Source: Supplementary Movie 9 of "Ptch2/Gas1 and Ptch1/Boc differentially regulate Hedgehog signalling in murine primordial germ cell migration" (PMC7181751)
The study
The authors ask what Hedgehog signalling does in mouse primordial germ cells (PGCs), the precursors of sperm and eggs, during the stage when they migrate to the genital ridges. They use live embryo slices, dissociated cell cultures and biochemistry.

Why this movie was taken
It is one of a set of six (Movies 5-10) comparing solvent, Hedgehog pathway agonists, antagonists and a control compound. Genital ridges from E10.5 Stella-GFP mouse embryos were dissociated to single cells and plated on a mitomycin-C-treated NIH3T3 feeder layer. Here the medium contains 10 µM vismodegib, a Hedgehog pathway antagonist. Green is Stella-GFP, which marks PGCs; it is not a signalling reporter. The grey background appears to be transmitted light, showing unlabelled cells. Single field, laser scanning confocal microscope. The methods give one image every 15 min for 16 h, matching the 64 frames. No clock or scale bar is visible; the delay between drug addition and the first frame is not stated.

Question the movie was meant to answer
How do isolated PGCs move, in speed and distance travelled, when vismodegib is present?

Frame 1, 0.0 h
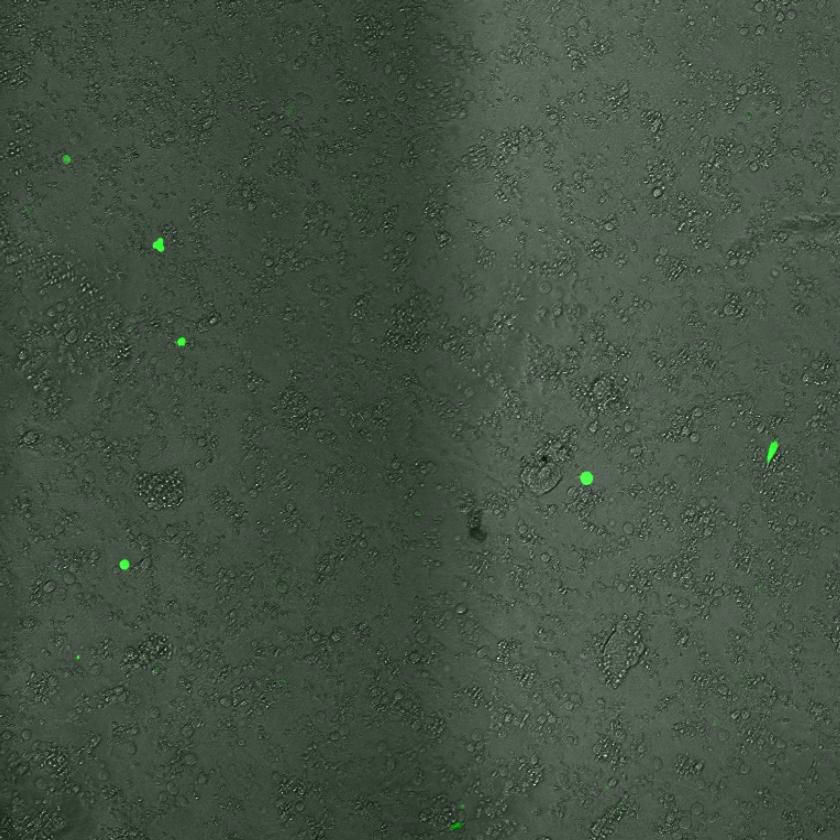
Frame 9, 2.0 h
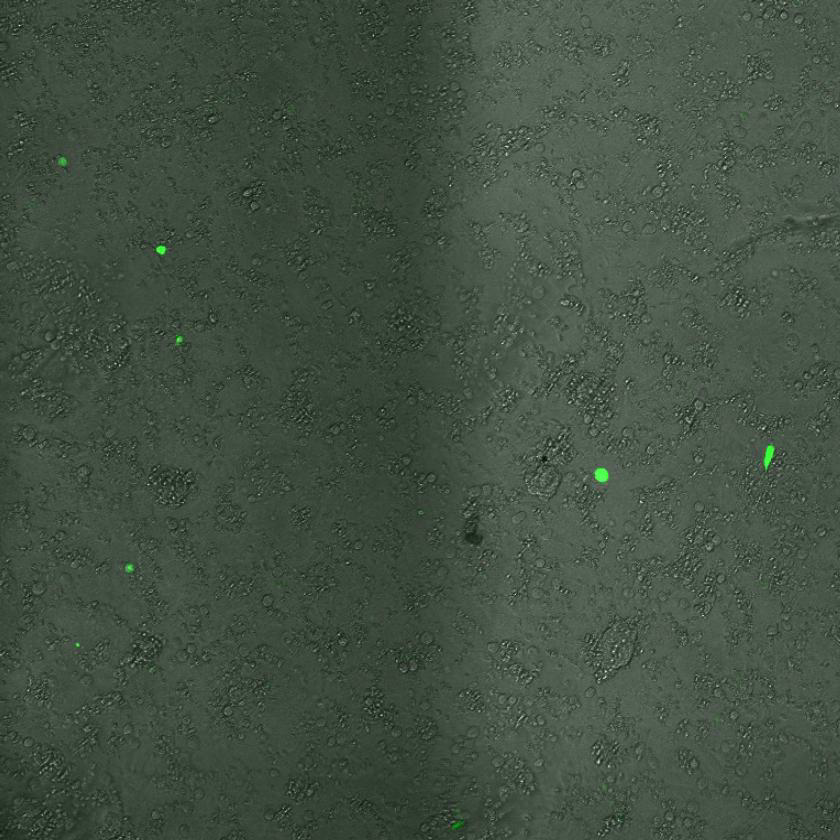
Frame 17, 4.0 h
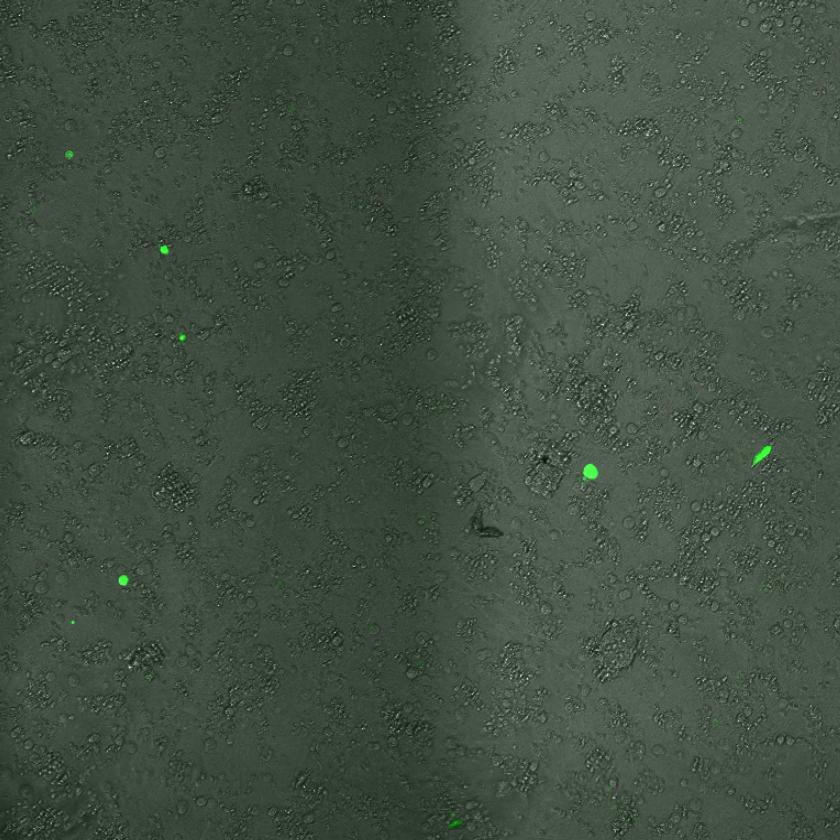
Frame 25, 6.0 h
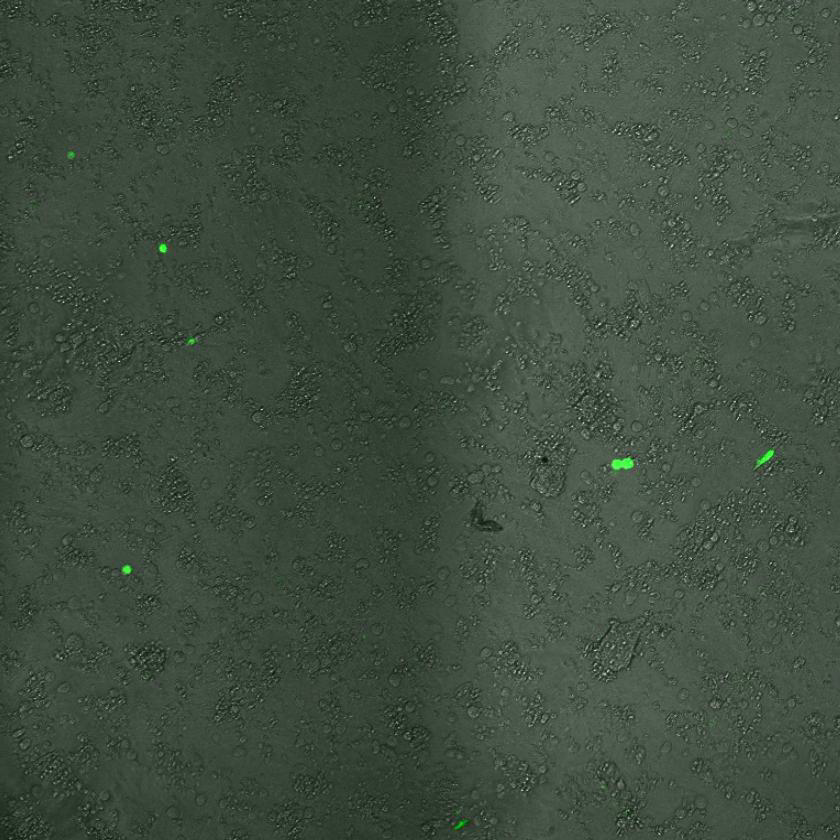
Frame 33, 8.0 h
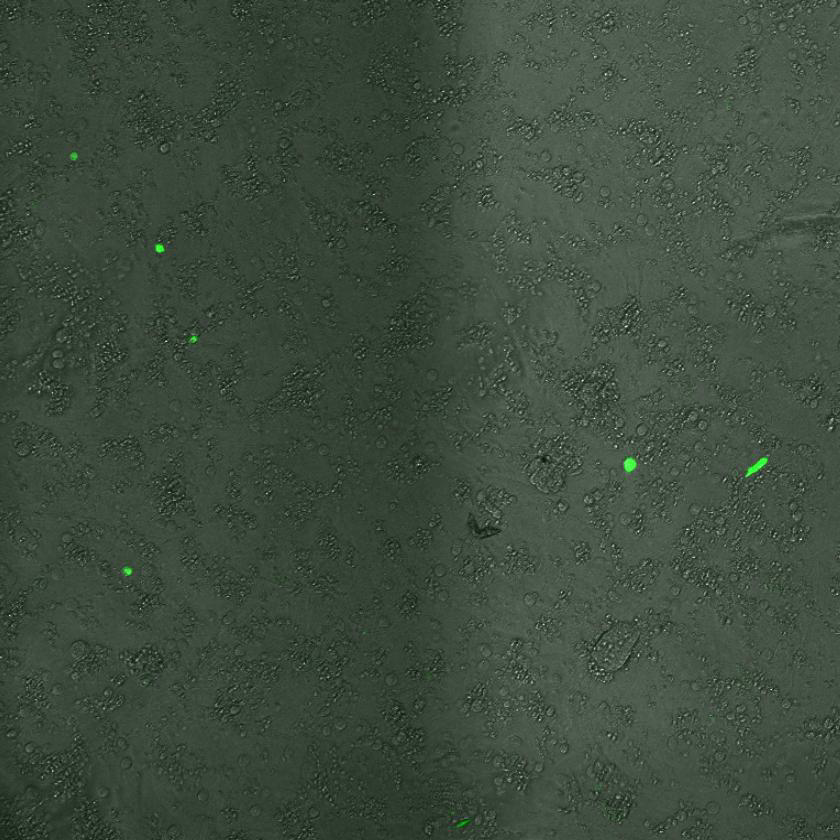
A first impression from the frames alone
The two most active PGCs converge, roughly halving the distance between them. The notes track these cells separately. By eye, the gap between their centres falls in steps from about 14 to about 7-8 initial large-PGC diameters. The large PGC moves toward the elongated one as a doublet at 5.2-6.8 h and again at 14.2-15.2 h. The elongated PGC moves tapered end first toward the large one at 7.2-8.8 h, and its long axis swings from steep to nearly along the line joining them. Stage drift cannot change a separation. Other work describes migrating mouse PGCs contacting one another through processes, so attraction, a shared substrate track or feeder contraction drawing both inward are all possible. With one pair, chance is a serious alternative.

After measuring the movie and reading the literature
Two germ cells near each other, cause unproven
In one drug-treated dish two mouse germ cells (1 pair) crept to about half their starting distance without touching, but only 5 of 21 comparable pairs across six movies moved closer at all, so there is no good evidence that these cells attract each other.

What failed first: attraction needs more approach than chance across pairs, and that test came out against it. Over six movies only 5 of 21 pairs starting 30-300 px apart ended closer; on average they separated by 28 px, against about 7 ± 11 px for randomly rotated tracks. The test that would show whether the cell layer carried the cells could not be settled.

The film shows primordial germ cells on a feeder layer with a Hedgehog antagonist. The first reader saw the two liveliest cells end about half as far apart as they began. That is correct for this one pair: 187 px at the start, 95 px at frame 62, 102 px at the end, about 12 falling to 6 cell diameters. Background drift is a few pixels.

The approach is uneven. The large cell supplies two thirds, first around its division-like two-lobed phase, again at frames 57-62. The elongated cell moves inward mainly at frames 30-39, thin end first. Between frames 39 and 57 the gap hardly changes, and at the end it reopens slightly. The cells never touch and no joining process is visible.

Evidence for something more than chance must be stated too. Both displacements lie within about two degrees of the joining line, and block-rotated tracks come this close in 0.2-0.4% of trials. Allowing for picking the best pair, that becomes 0.16 over 72 pairs in six movies, but 0.05 over Movie 9's 21 pairs; an approach this large within Movie 9 alone has a family probability of 0.003 or less. Across all movies, one such halving is expected in 38-57% of randomised sets. Coincidence is favoured, at about 65%, not proven.

Granules touching the elongated cell shift with it by eye, and chained templates agree, but masked flow found little, with poor correlation. Local layer movement remains possible for that cell. One solvent pair in Movie 5, hand-tracked with uncertain identity, also closed from 168 to 65 px, so vismodegib may not be needed.

The source paper treats these films as random motility and plots velocity and distance; slices are separate. Passages of the review file, supplement and reporting summary mention no pair approach. The nearest paper opened, PMC12409985, describes contacts between mouse PGCs through processes; coalescence in genital ridges is also known.

Seen: one pair approaching. Untested: its cause. Interest is low.

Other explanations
1. Local substrate motion or feeder contraction, at least for the elongated cell (about 20%). FOR: at f29-37 the granule band touching it rearranges leftward with it (by eye); chained templates nearby moved -13 to -28 px in x at several points over f30-39. AGAINST: those correlations were low (0.2-0.4) and templates near the cell may contain its outline; GFP-masked flow was about -1 px against -20 px for the cell, but at correlation 0.27 it is probably biased to zero, and the synthetic-shift control does not test texture loss. Unresolved. For the large cell, flow was about 3 px against 34 px at f21-31, so flow measured there does not explain its move, with the same caution.
2. Attraction, or contact through unlabelled processes (about 12%). FOR: both displacements aligned; thin end leading; processes between embryonic PGCs are known; the family P of 0.05 or less within Movie 9. AGAINST: 5 of 21 pairs approach, no visible process, no contact, reopening.
3. Division shifting the centroid (about 3% as sole cause): lobes are about 12-13 px apart, so about 6 px, well short of 58 px.
4. Stage drift or stitching: excluded; both cells lie right of the seam and drift is a few px.

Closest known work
Nearest opened: PMC12409985 (review, checks, passages): PGCs form long thin protrusions contacting other PGCs, citing Gomperts et al. 1994 (itself not opened), and E-cadherin is enriched at PGC-PGC contacts. Same: interaction among migrating mouse PGCs. Differs: contact-based, in embryos; no tracked approach of two separated cells on a feeder, no Smoothened antagonist.
PMC3188585 (opened, a check, passages): E11.0 slices in which PGCs gradually coalesce into clusters and Steel factor reverses it. Same: filmed mouse PGCs coming together. Differs: many cells in tissue, ending in clusters.
PMC7181751 (source, opened): random motility only.
PMC7663743, PMC6952792: search results only (cadherins in germ cells and gonads).
Left as new: one pair approaching without contact, which does not stand as a finding.

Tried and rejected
Phase-correlation tiles failed (error). Chained templates and masked flow disagree about the elongated cell, so carriage is undecided. The family-wise rigid test in a check returned 0.0 for its smallest-p version because 4,000 rotations cannot resolve p near 0.0002; I do not use it and quote a simple multiplication instead. The hand-tracked Movie 5 pair is kept out of all pooled tests. The null assumes each cell's direction is free and rests on few cells (about 4-7 per movie), one field per treatment; some Movie 8 pairs look like recent daughters and may add to the separation. Not possible here: graded plating density, labelled feeder or membrane, replicate vismodegib fields. Lengths are uncalibrated pixels.

